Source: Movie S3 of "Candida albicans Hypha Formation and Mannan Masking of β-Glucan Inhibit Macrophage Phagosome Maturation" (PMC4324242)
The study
The authors film mouse macrophages taking up the fungal pathogen Candida albicans, and test whether fungal viability, cell shape (yeast or hypha) and cell wall composition affect how the phagosome matures after uptake.

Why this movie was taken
It is the control half of a pair. Macrophages of the mouse line J774.1 are mixed with live cells of the control strain CAI4 (NGY152, wild-type cell wall); the companion movie uses a mutant with shortened O-mannan chains in its cell wall. Green is FITC, put on the fungal cells before mixing. Red is LysoTracker Red, a dye in the medium that collects in acidic compartments. Grey is the transmitted-light image. Single panel; images 1 min apart for about 5 h; the clock at top right reads h:min:s. The scale bar at bottom left has a tiny label that seems to read 2.40 µm. The standard assay uses three yeast per macrophage.

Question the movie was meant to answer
What happens to the fungal cells and the macrophages over 5 h, and does LysoTracker signal appear around fungi that are taken up, when and how strongly?

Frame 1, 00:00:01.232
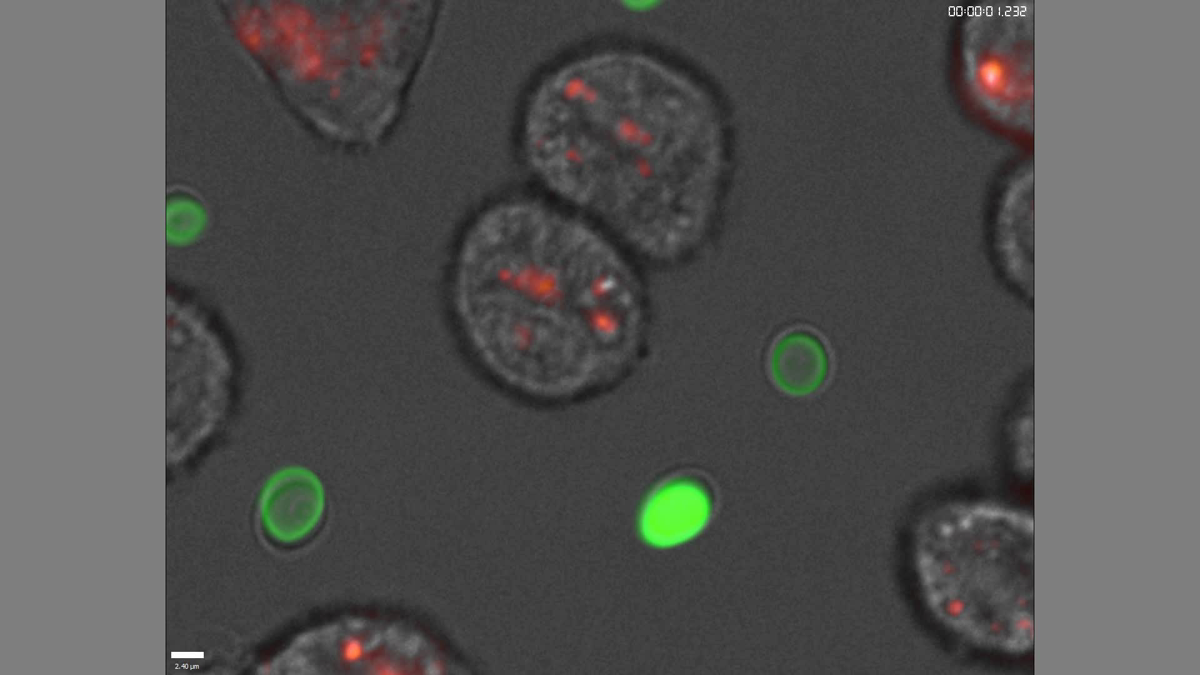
Two cell types are about to meet: J774.1 macrophages and live *Candida albicans* yeast with a normal, mannan-rich wall. In other work, macrophage lectin receptors bind wall mannans and β-glucans, actin drives membrane around the fungus, and the new phagosome fuses with endosomes and lysosomes while V-ATPase pumps acidify it. *Candida* can counter by switching from yeast to hypha, which may stretch or rupture the compartment. The movie tests whether LysoTracker gathers around ingested fungi, and how that relates to fungal growth.

At the start, no interaction has begun. The yeast in view are oval, without obvious buds or germ tubes, and lie free between the macrophages. FITC, which couples to amines on wall proteins, outlines most of them as a rim. It marks only the wall present at labelling, so new growth should be largely unlabelled. One yeast is filled with dye throughout; its membrane was probably leaky, so it may be dead, though heavy labelling alone is possible.

The macrophages are mostly rounded, two of them pressed together, and appear intact. Their LysoTracker signal sits in scattered puncta and clusters, presumably resting lysosomes and late endosomes, and none surrounds a fungus. These acidic stores are the baseline for judging later phagosome maturation.

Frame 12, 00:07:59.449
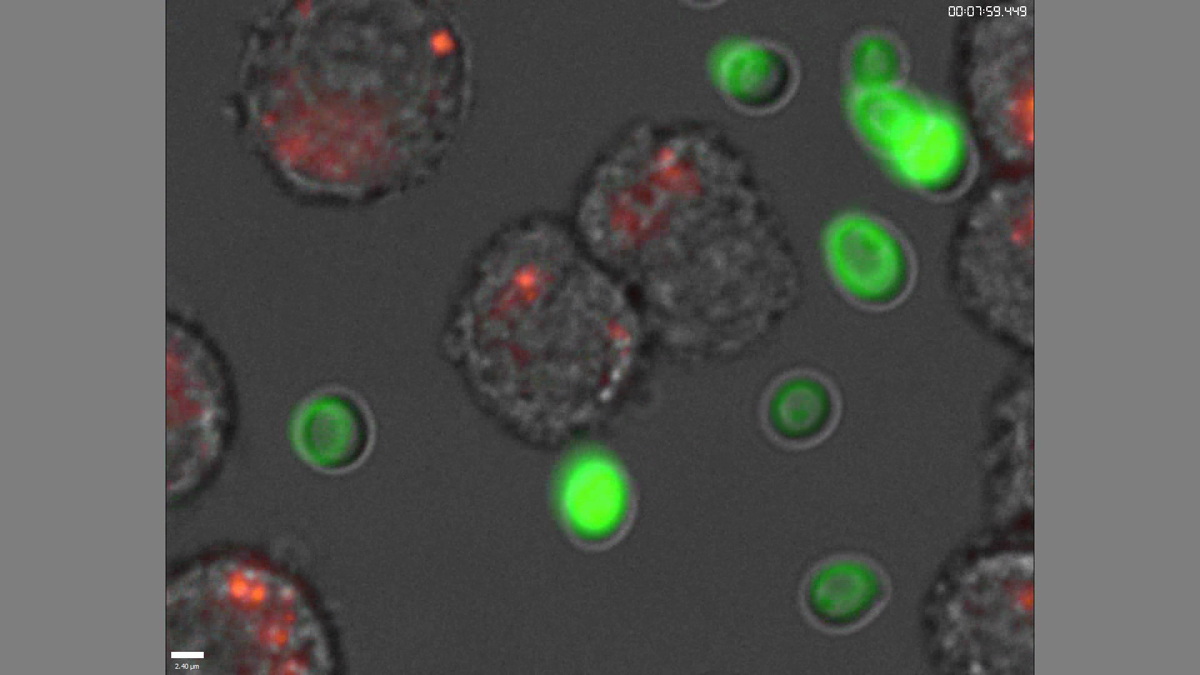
The macrophages and fungi are still in the encounter phase: yeast touch macrophages, but none has been engulfed. *Candida* yeast cannot swim, so the new arrivals are probably settling or being carried in by fluid flow. The heavily labelled yeast reaches the lower macrophage of the pair at about 3 min, separates within two minutes, and by 8 min lies against its underside. That first contact evidently did not hold, probably because too few receptors had bound wall sugars to anchor it. A cluster of yeast, perhaps including a mother and bud still joined, now lies against a macrophage at the edge of the field.

The paired macrophages' margins have become rougher, which could reflect actin-driven ruffling, although a focus shift would look similar. Their LysoTracker-positive organelles have regrouped, most clearly to one side of the upper cell, but none gathers around a fungus. With no phagosome yet, this is ordinary lysosome movement rather than maturation. The yeast show no germ tubes.

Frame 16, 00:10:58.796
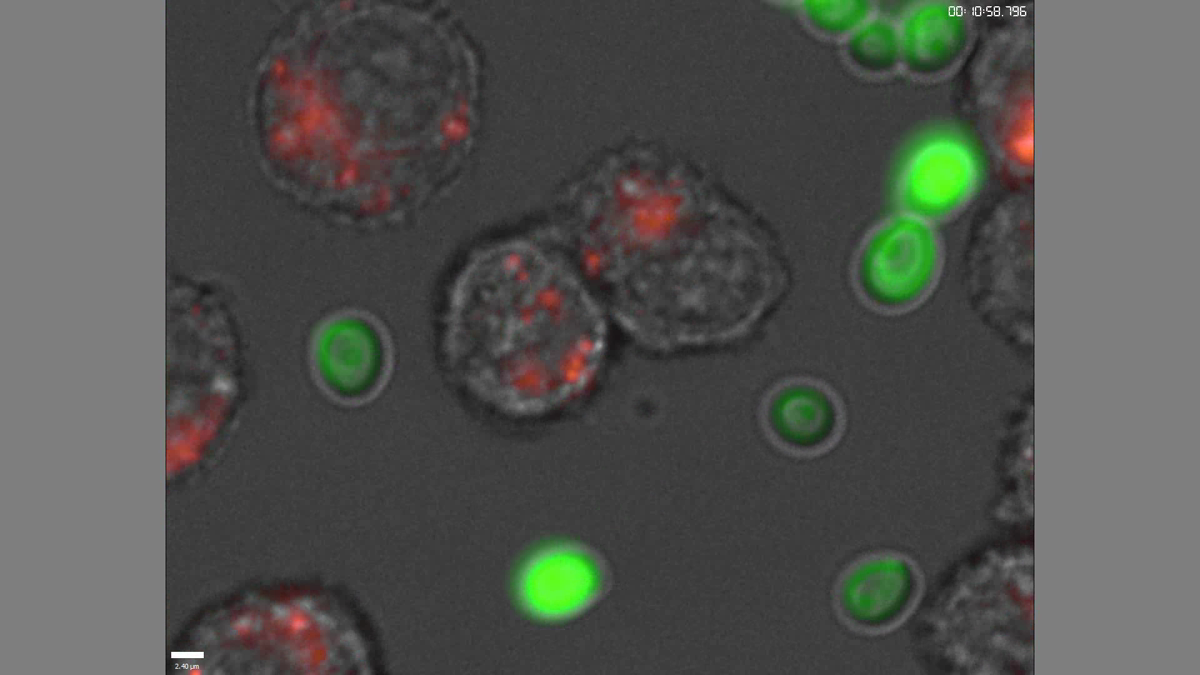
The fungi and macrophages still fail to form a lasting attachment, and no phagosome has formed. The heavily labelled yeast leaves the lower macrophage within a minute and keeps moving away, turning as it goes, so its second contact was also too weak to hold it. Other loose yeast turn and shift too, as passive, unanchored particles would. At the edge of the field, three yeast move off together, so they probably adhere or remain joined as mother and bud. A second heavily labelled yeast stays beside the macrophages there, now touching another yeast, but no membrane is seen enclosing it.

The macrophages keep redistributing their LysoTracker-positive organelles. In the large neighbouring cell these sit beside a clear, round area, probably the nucleus, as expected if microtubule motors hold lysosomes near the centrosome. The paired cells' outlines now look smoother, which weakens the earlier suggestion of ruffling, though focus may contribute. No acidic ring surrounds any fungus, and no clear germ tube has emerged.

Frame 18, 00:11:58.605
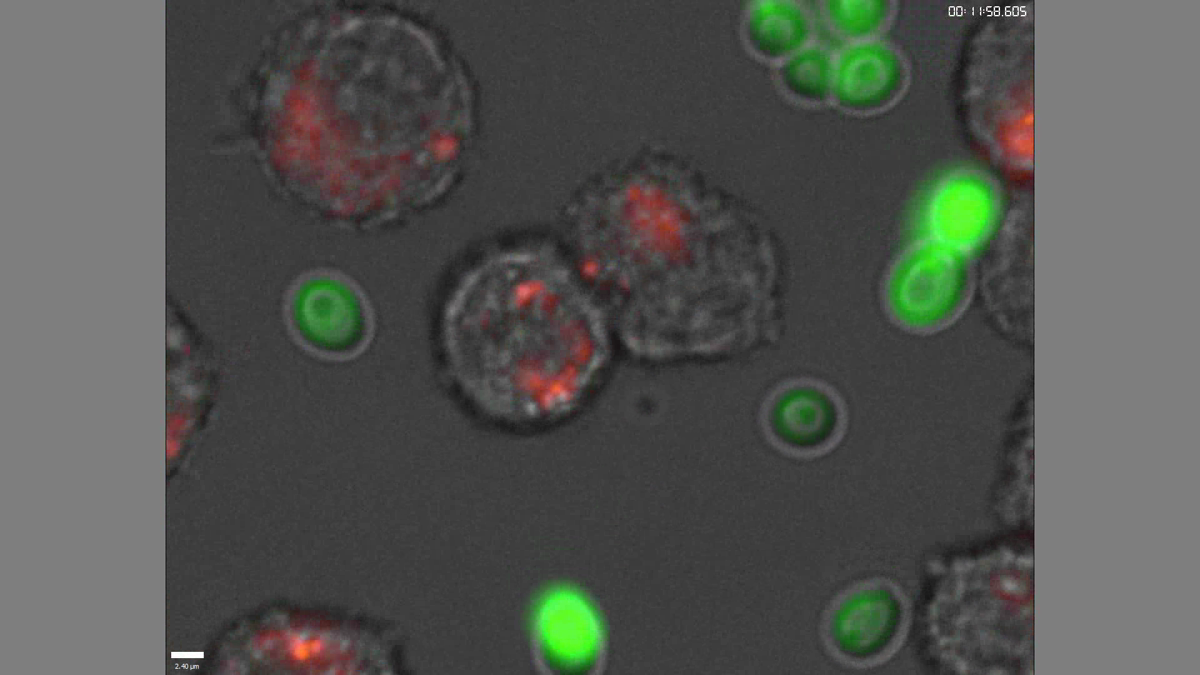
The fungi are still outside the macrophages, but the heavily labelled yeast at the edge of the field has kept its contact. With its attached partner, it shifts about 3 µm in a minute, keeping nearly the same orientation, and now sits against two neighbouring macrophages. Receptor binding could be starting to hold it there, but other loose yeast drift as far in different directions, so active pulling cannot be claimed. No membrane cup encloses either cell. The group described earlier as three yeast contains at least four, still moving together. The other heavily labelled yeast drifts farther from the pair.

The large macrophage now shows a thin process, probably a filopodium, reaching into open medium; in other work, such actin-based extensions help capture particles. A macrophage at the lower edge contains a small, faint LysoTracker ring with no FITC inside, perhaps an acidic vacuole or macropinosome, not evidence of a fungal phagosome. Yeast shape is unchanged.

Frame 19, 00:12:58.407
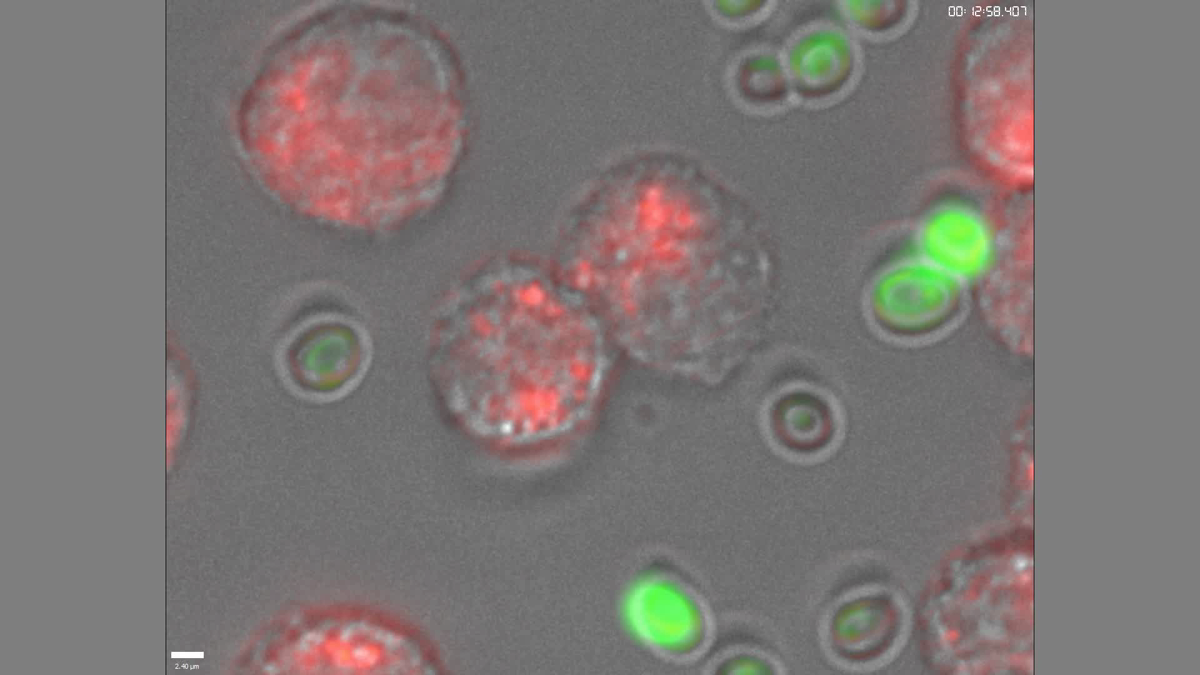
The macrophages have still engulfed nothing, but one contact is lasting: the heavily labelled yeast at the edge of the field slides about 2 µm and now lies against the lower of the two neighbouring macrophages. Its partner stays attached and points away from that cell. Over the same minute the other heavily labelled yeast drifts about 7 µm through open medium. Receptor–wall binding is therefore a more plausible reason for the contact, though no membrane cup confirms it.

LysoTracker looks stronger throughout all macrophages, but the background brightened and FITC dimmed in the same step, so an imaging change is likelier than sudden acidification. The faint reddish arcs beside the yeast are probably optical too, not phagosomes. The large macrophage's thin process is no longer visible, either withdrawn or out of focus. Three of the four grouped yeast shift together; whether the fourth has detached is unclear. No yeast has formed a germ tube.

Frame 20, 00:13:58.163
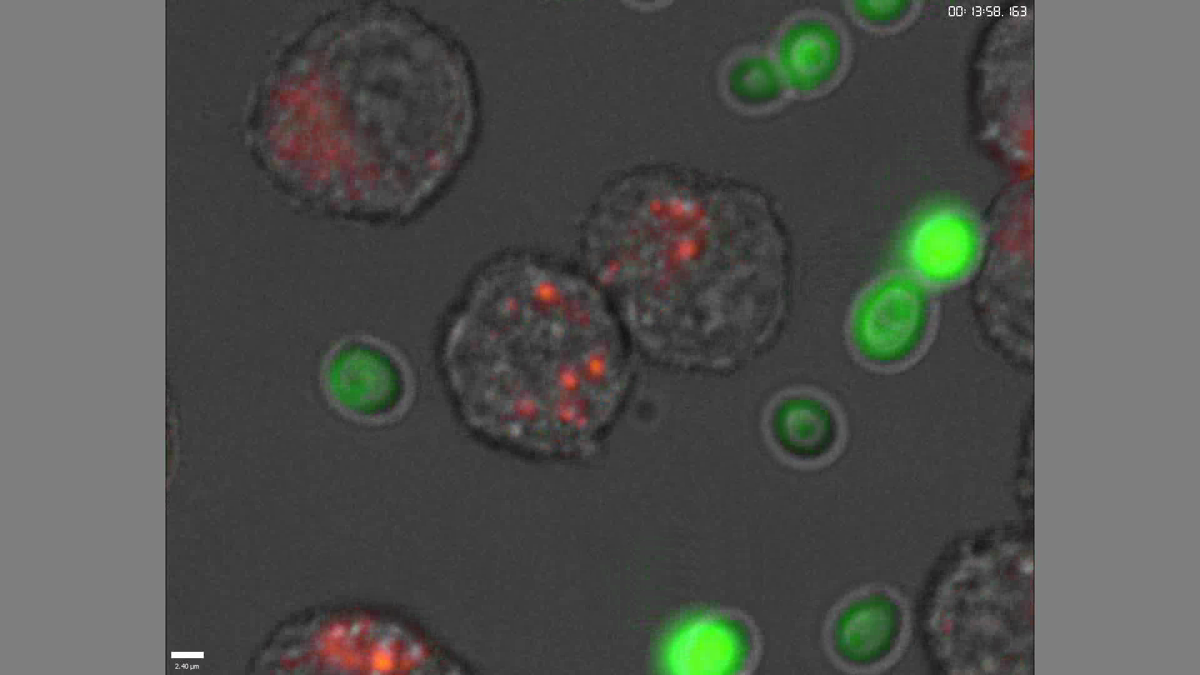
The fungi remain outside the macrophages, and the most persistent contact now looks weaker. The heavily labelled yeast still touches the lower of the two neighbouring macrophages, but it has shifted about 1 µm outward, while its attached partner swings about 2.5 µm farther from that cell. A few receptor bonds could let the pair pivot like this, but so could loose contact in moving fluid; a closing phagocytic cup would have drawn them in. The other heavily labelled yeast keeps drifting, and a lone yeast moves about 3 µm toward the paired macrophages without reaching them, whereas two others barely move, probably because they have settled.

The apparent LysoTracker surge reversed in one minute as the background darkened and the arcs beside the yeast vanished, supporting an imaging cause rather than acidification. The lower paired macrophage again shows discrete acidic organelles, and the large macrophage holds its own to one side of the clear, probably nuclear, area. None surrounds a fungus, and no germ tube is visible.

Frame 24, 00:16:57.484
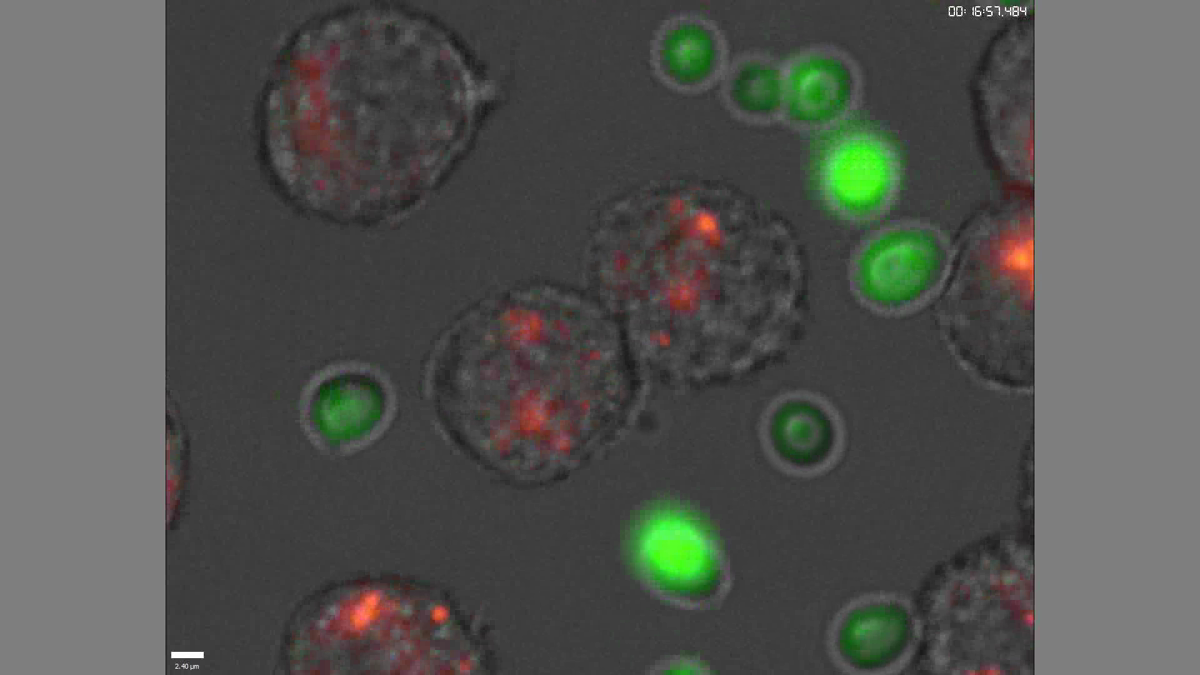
A macrophage now appears to be engaging a yeast along a patch of membrane, but it has engulfed nothing. The heavily labelled yeast loses its contact with the lower of the two neighbouring macrophages, so its binding was not lasting after all. As the yeast pair swings, its partner first approaches the upper paired macrophage, then moves back to the neighbouring cell by about 16 min. That macrophage's margin has advanced about 2.5 µm and follows the yeast's curve. Receptor binding and local actin assembly could produce this fit, though the whole cell may simply have shifted and the yeast pressed into it. No arms extend around the fungus.

The engaging macrophage also shows a bright LysoTracker cluster, but it lies inside the cell, away from the contact, and may have moved into view with it.

The large macrophage pushes out a pointed process opposite its lysosomes, probably actin-driven probing. The other heavily labelled yeast has drifted back toward the paired macrophages without touching them. No germ tube is visible.

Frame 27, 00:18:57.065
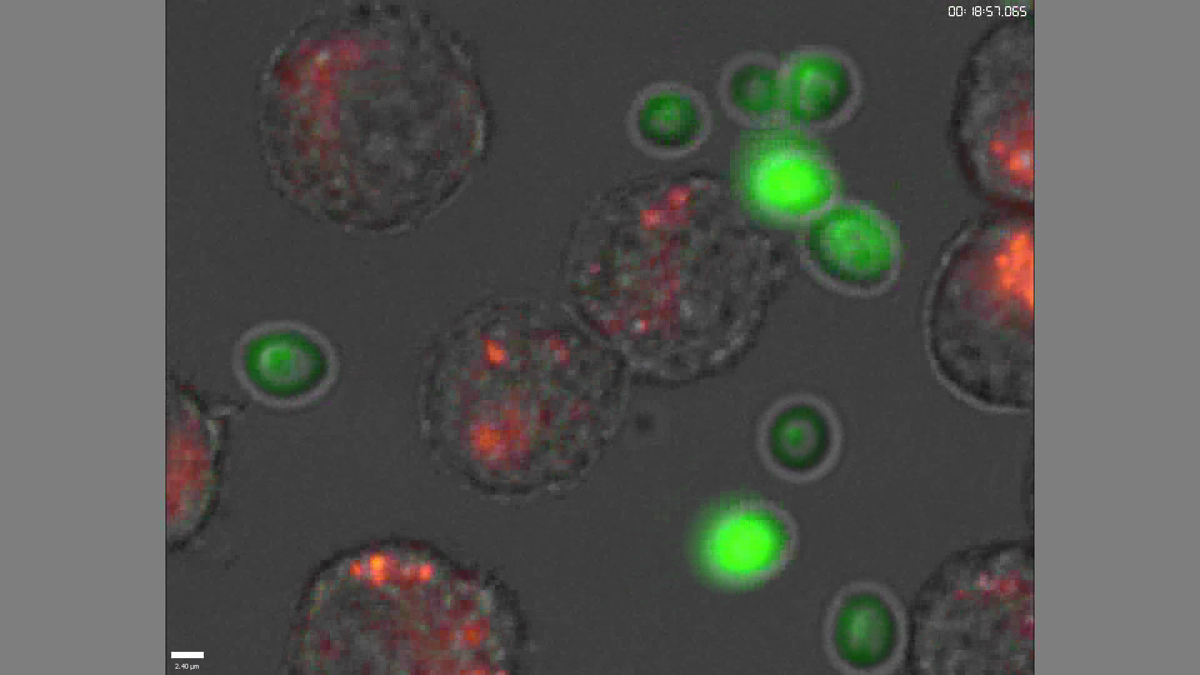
The engaging macrophage has lost its yeast, and the upper paired macrophage now touches the same fungal pair. Within a minute a gap opens between the yeast and the first macrophage, whose curved-in margin rounds out again. This weakens my earlier reading of active engagement: the fit was more likely brief contact or pressing. The pair pivots, staying joined, until the heavily labelled yeast moves about 5 µm and overlaps the upper paired macrophage's edge. No cup surrounds it, and that cell's LysoTracker-positive organelles stay away from the contact, so this looks like surface contact, not a phagosome.

The macrophages keep remodelling their surfaces. The large one withdraws its pointed process, the lower one raises a rounded protrusion that disappears within a minute, and one at the opposite edge extends a short process toward, but not touching, a lone yeast. Actin turnover could drive all three. The fourth grouped yeast is now clearly separate. No germ tube is visible.

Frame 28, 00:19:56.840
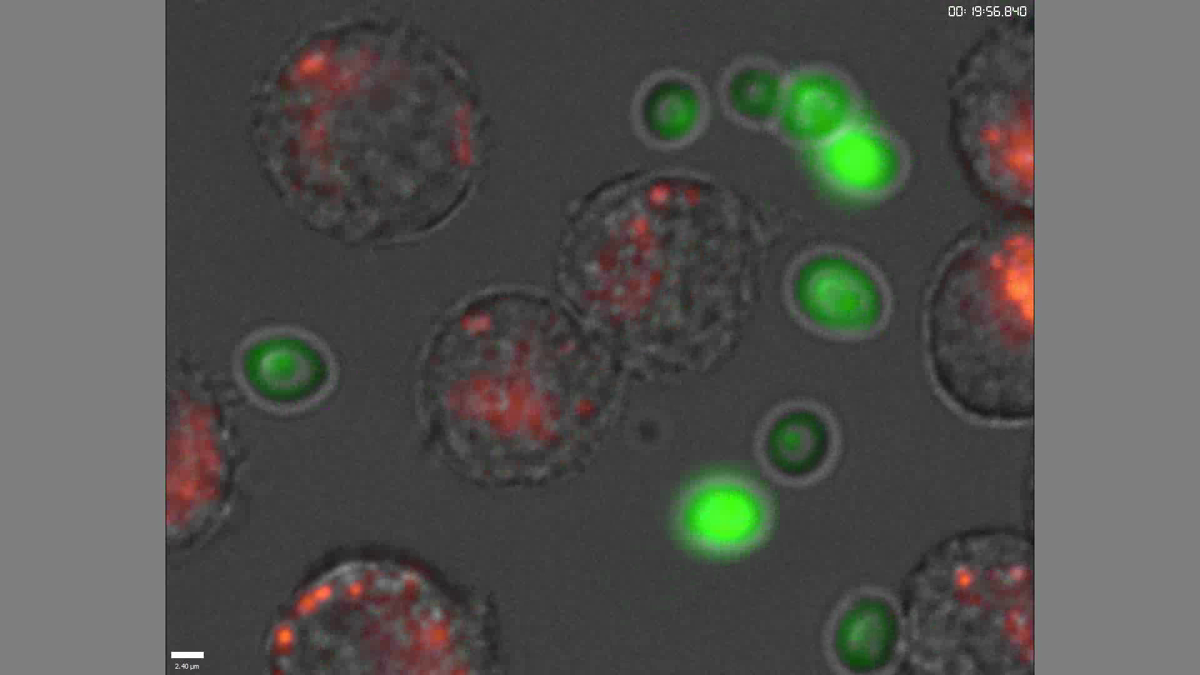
The upper paired macrophage has also lost its yeast, so after about 20 minutes the fungi remain outside. The heavily labelled yeast moves about 5 µm away within a minute, and its partner moves off separately, leaving clear medium between them. Both earlier explanations of that pair as firmly joined now look wrong; it was probably loose adhesion, not mother and unseparated bud. The heavily labelled cell now touches another yeast instead, so wall-to-wall stickiness between fungi seems at least as strong as their grip on macrophages.

Where the yeast had rested, the macrophage shows faint, ragged extensions, perhaps actin-based ruffles or leftover membrane tethers, though a focus change is possible. Its acidic organelles stay on the other side of the cell, as expected without a phagosome.

The large macrophage now has a second LysoTracker cluster opposite its main one, and the lower one lines its acidic organelles along its margin, probably by motor-driven transport. Neither cell holds a fungus. No germ tube is visible.

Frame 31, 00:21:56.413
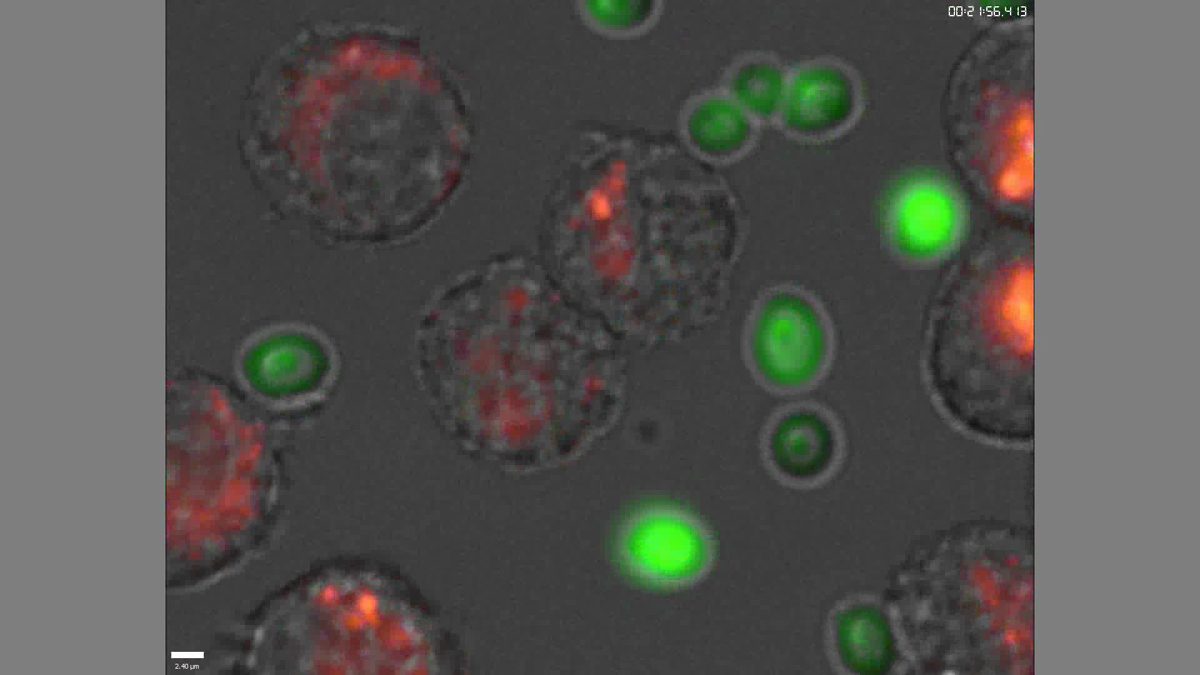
The macrophages are now closing on the yeast themselves, though none has engulfed one. The clearest case is the cell opposite the neighbouring pair: it first pushes out a pointed process, then advances its margin about 3 µm within two minutes to meet a lone yeast that has barely moved. A thin, dark curved edge now lies along the yeast's near side. Local actin assembly probably drives this, perhaps steered by soluble fungal cues, and the edge could be an early phagocytic cup. Random spreading into a settled yeast is still possible. No LysoTracker-positive ring has formed there, as expected before a sealed phagosome exists.

The heavily labelled yeast leaves its fungal neighbours and moves about 6 µm back beside the two neighbouring macrophages, so I overstated fungal stickiness. The other three form a short chain whose end touches the upper paired macrophage.

That cell and the large one gather acidic organelles beside clear, probably nuclear, areas, so the large cell's second cluster was transient. No germ tube is visible.

